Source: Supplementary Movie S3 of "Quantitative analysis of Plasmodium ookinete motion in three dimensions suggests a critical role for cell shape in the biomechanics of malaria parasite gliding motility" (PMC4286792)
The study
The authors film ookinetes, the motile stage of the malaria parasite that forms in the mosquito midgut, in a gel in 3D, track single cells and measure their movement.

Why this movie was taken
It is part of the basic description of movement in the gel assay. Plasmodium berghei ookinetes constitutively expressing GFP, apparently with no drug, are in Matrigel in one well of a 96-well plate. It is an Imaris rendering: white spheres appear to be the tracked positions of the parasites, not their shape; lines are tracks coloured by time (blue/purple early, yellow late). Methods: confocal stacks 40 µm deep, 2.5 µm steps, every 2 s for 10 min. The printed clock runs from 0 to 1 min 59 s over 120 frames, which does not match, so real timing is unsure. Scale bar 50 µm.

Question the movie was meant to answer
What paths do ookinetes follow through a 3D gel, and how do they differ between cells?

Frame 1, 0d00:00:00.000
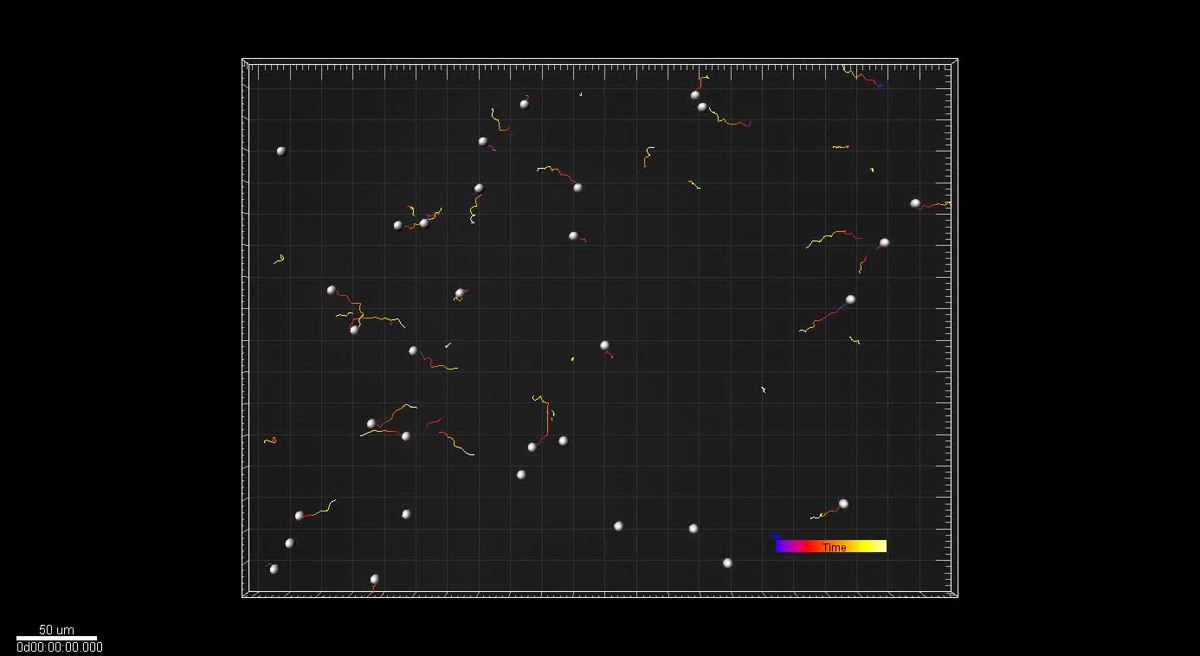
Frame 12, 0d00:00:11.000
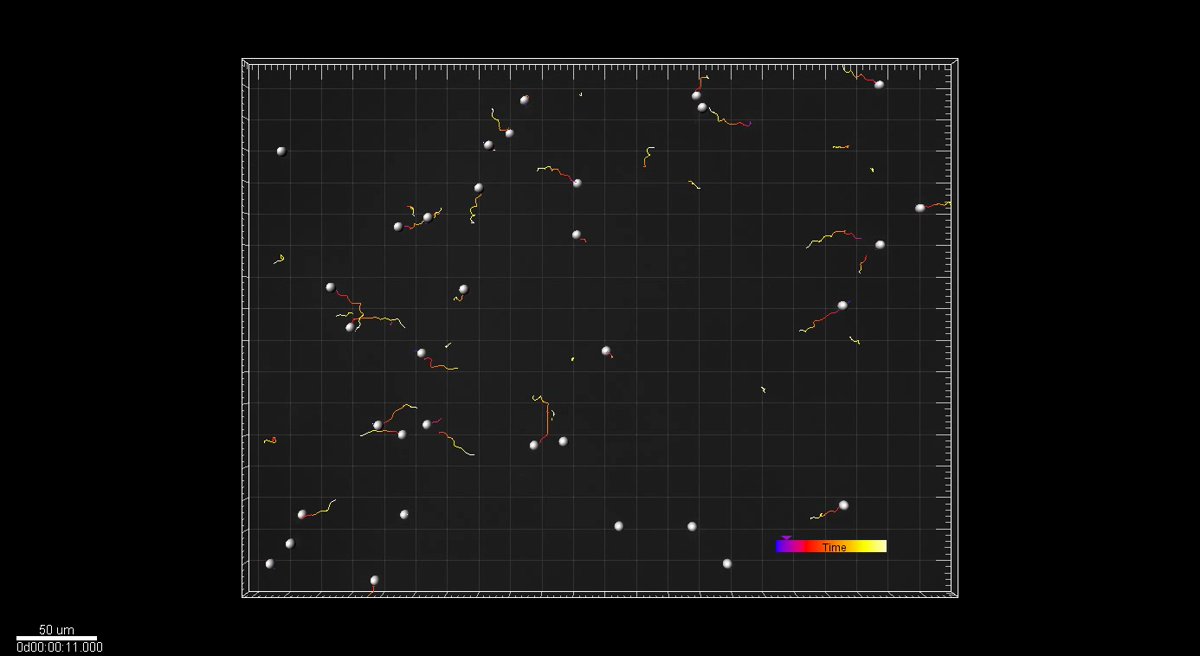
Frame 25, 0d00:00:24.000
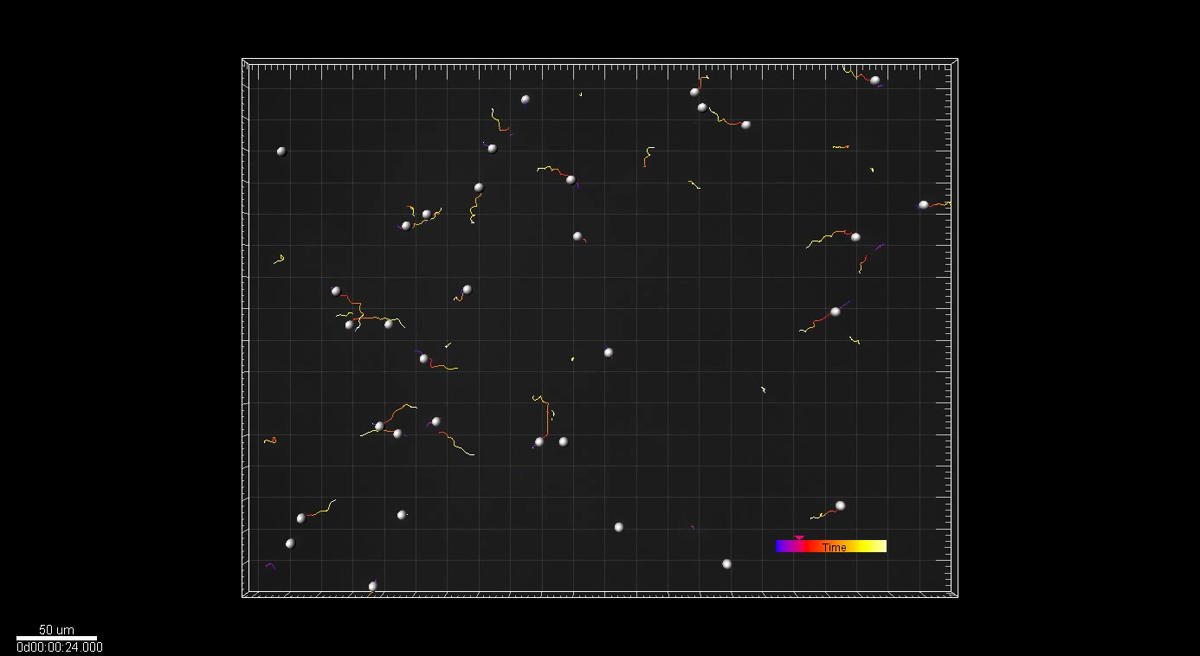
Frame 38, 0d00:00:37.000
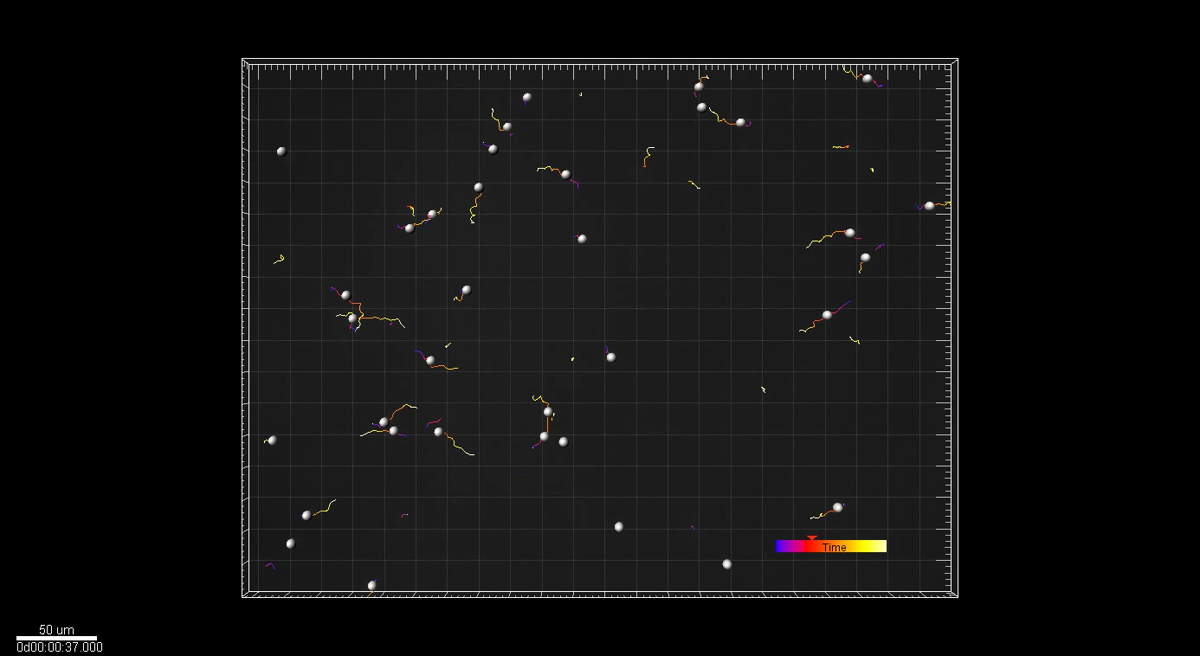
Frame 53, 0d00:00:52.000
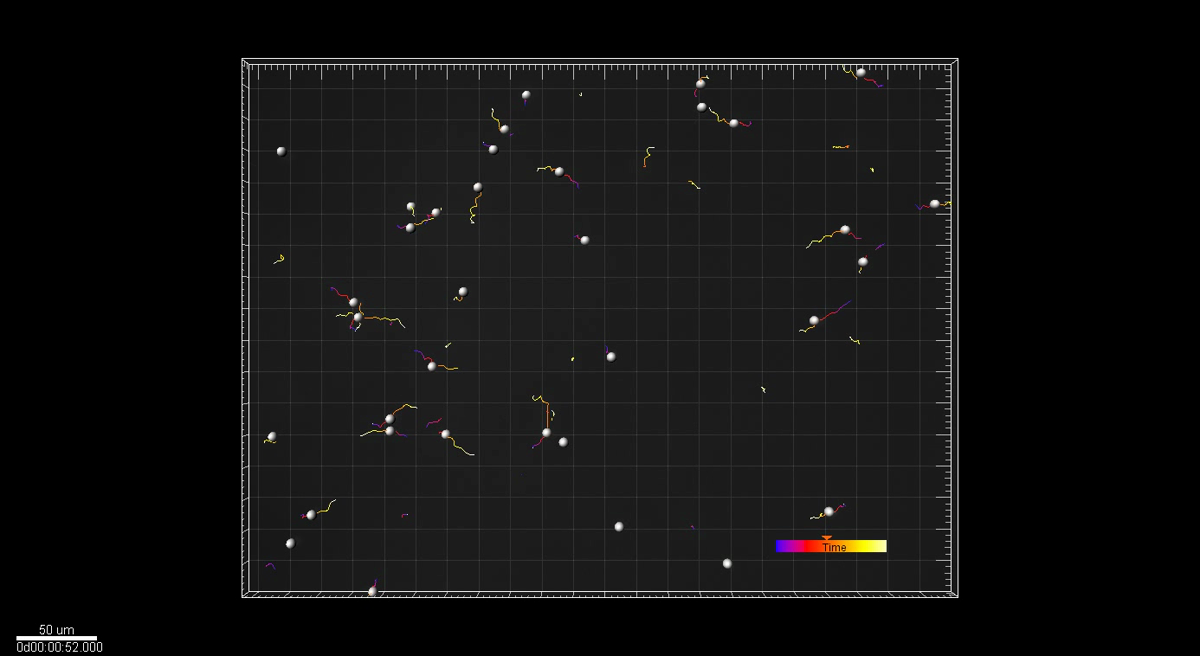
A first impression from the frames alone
Long ookinete runs share one axis, the field's long dimension, while pointing both ways along it. Read by eye from start and end positions, about 14 of the 16 or so tracks netting more than about 20 µm lie within roughly 30° of the lateral axis. These include the right-hand leader, the arched path, both lower-left pair members, the boundary leaver and the left-centre runner. The clear exceptions are the restarted upper left-centre cell and the left-centre cell that turns sharply. Random headings would put only about a third within 30° of any given axis. The notes took opposed directions as evidence against a common cue, but opposed directions along one axis are what an aligned medium or aligned cells would give. Inference: elongated parasites, or the matrix, may have been aligned by shear when the gel was pipetted and set, and persistent gliding keeps that axis. A wrong pixel aspect ratio, tracker bias or chance in one field are alternatives. Fixed cells do not shift, so stage drift is not.

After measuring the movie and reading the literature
Long parasite runs favour one sideways axis
In one filmed patch of gel, 11 of the 15 malaria parasites that travelled farthest ran mostly left or right rather than up or down the picture, about equally both ways, but this is a single patch and could be chance.

The decisive test, the same measurement in other wells, cannot be run: no other field of tracks in gel is supplied as a movie. What follows concerns 15 long-running cells in one field.

Ookinetes in Matrigel are described by the authors as moving in random directions. The first reader saw that the longest runs in Movie S3 lie along the picture's long side, both ways. Measured on linked sphere positions, 11 of 15 tracks netting over 20 µm lie within 30° of lateral, where chance gives 5; seven go left and eight right. Axial resultant is 0.57 at 3°, p 0.005, or 0.024 after allowing for the choice of distance cut-off. The 15 are distinct cells. The 23 shorter tracks show no axis (10 within 30°, p 0.49), so the claim is confined to long runs.

The display did not create it. Grid and spheres are isotropic and stationary spheres stay put. Raw Movie S2 is the same field mirrored; tracked separately it gives the same axis with weaker support (8 of 13 within 30°, p 0.07; p 0.027 above 15 µm; p 0.17 above 8 µm). It adds no second field. A two-fold calibration error is unlikely from body lengths, a modest one is not excluded.

The cause is untested. The reader's suggestion that parasites were aligned as the gel was pipetted does not fit the Methods: parasites settled onto, then invaded, gel already coated on the plate. Aligned matrix was never imaged. Only four usable stationary cells exist, with scattered body axes. Fig. 4B, another in vitro field at a low cytochalasin dose, has no significant axis (7 of 15, p 0.37). A field that size would detect an equal skew 87% of the time, though its long tracks number only nine and conditions differ. I favour chance with path persistence (about 60%) over a field-wide cue (about 22%).

One statistical point survives whichever is right. The paper asked whether mean signed displacements differ from zero. That excludes drift and a common heading, but not a two-way axis: simulated strongly axial data pass at the false-positive rate, and these 15 tracks give p 0.84 and 0.31. The oblique plots cannot fill the gap. My searches found no axial test for ookinetes in gel; the nearest work opened concerns sporozoites among obstacles and ookinetes on gels of different stiffness. A doubled-angle test on the exported tracks, well by well, would decide; uniform axes would refute the guidance idea.

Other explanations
(1) Aligned gel or other field-wide physical cue, about 22%. For: opposed headings, field-wide, both halves. Against: short runs show no axis and Fig. 4B does not repeat it. The test needed, matrix imaging or other wells' exported tracks, cannot be run. The reader's route by which cells are sheared as gel sets conflicts with Methods: ookinetes settled on and invaded pre-coated Matrigel. 
(2) Resting body alignment, included in (1): not testable. Of 5 stationary objects one is the time bar; the 4 usable have axes 71, -15, 47, -29°. Moving bodies: R 0.28, axis 16°, p 0.13. 
(3) Unequal x/y calibration, about 5%. A two-fold vertical stretch only lowers mean cos2θ from 0.56 to 0.19, while elongated bodies in S2 have median length 7.7 near horizontal, 8.2 at 45-67° and 6.3 near vertical (90th percentile 8.3, 8.5, 9.5). A two-fold error is unlikely; a modest one (the 7.7 to 6.3 medians point that way) is not excluded. 
(4) Tracker, edge or depth selection, about 13%. Drift is excluded: six stationary spheres shift ≤1.3 µm and headings are opposed. Raw S2 agrees, so tracker bias is unlikely. Loss through the 40 µm depth cannot be measured because z is not shown.

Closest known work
Nearest: PMC4286792 (source, opened). Same field and assay; reports no signed directional bias. Left as new: a two-way axis in 11 of 15 long runs of one field, a property its test cannot detect. 
PMC3116815 (opened in passages): obstacles and skin structure shape sporozoite paths; same idea of physical guidance, different stage and setting. 
PMC8033522 (opened in passages): ookinete paths become more directional on stiffer polyacrylamide; not a shared axis. 
PMC3402405 (opened in passages): wild-type ookinetes in Matrigel glide helically, IMC1h-KO straight; no shared axis in passages read. 
PMC3906025 (opened in passages): Toxoplasma 3D Matrigel assay with drift correction; no shared axis in passages read. 
PMC8956187 (not opened; abstract only): fibre alignment guides migrating animal cells.

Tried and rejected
Against my reading that the skew is real: short runs 10/23, p 0.49; S2 at >8 µm p 0.17 and >20 µm p 0.07; Fig. 4B p 0.37 and 0.20; moving-body axis p 0.13; p 0.024 after cut-off correction. Drift, rendering aspect, tracker bias and a polar cue were tested and disfavoured. S2 was rejected as a replicate (same field mirrored). Figs 2B, 4C and 6A were rejected as other wells because of foreshortening and z mixing. Local following is not supported: pair agreement 0.28, 0.21, 0.18, 0.48 with rising distance.

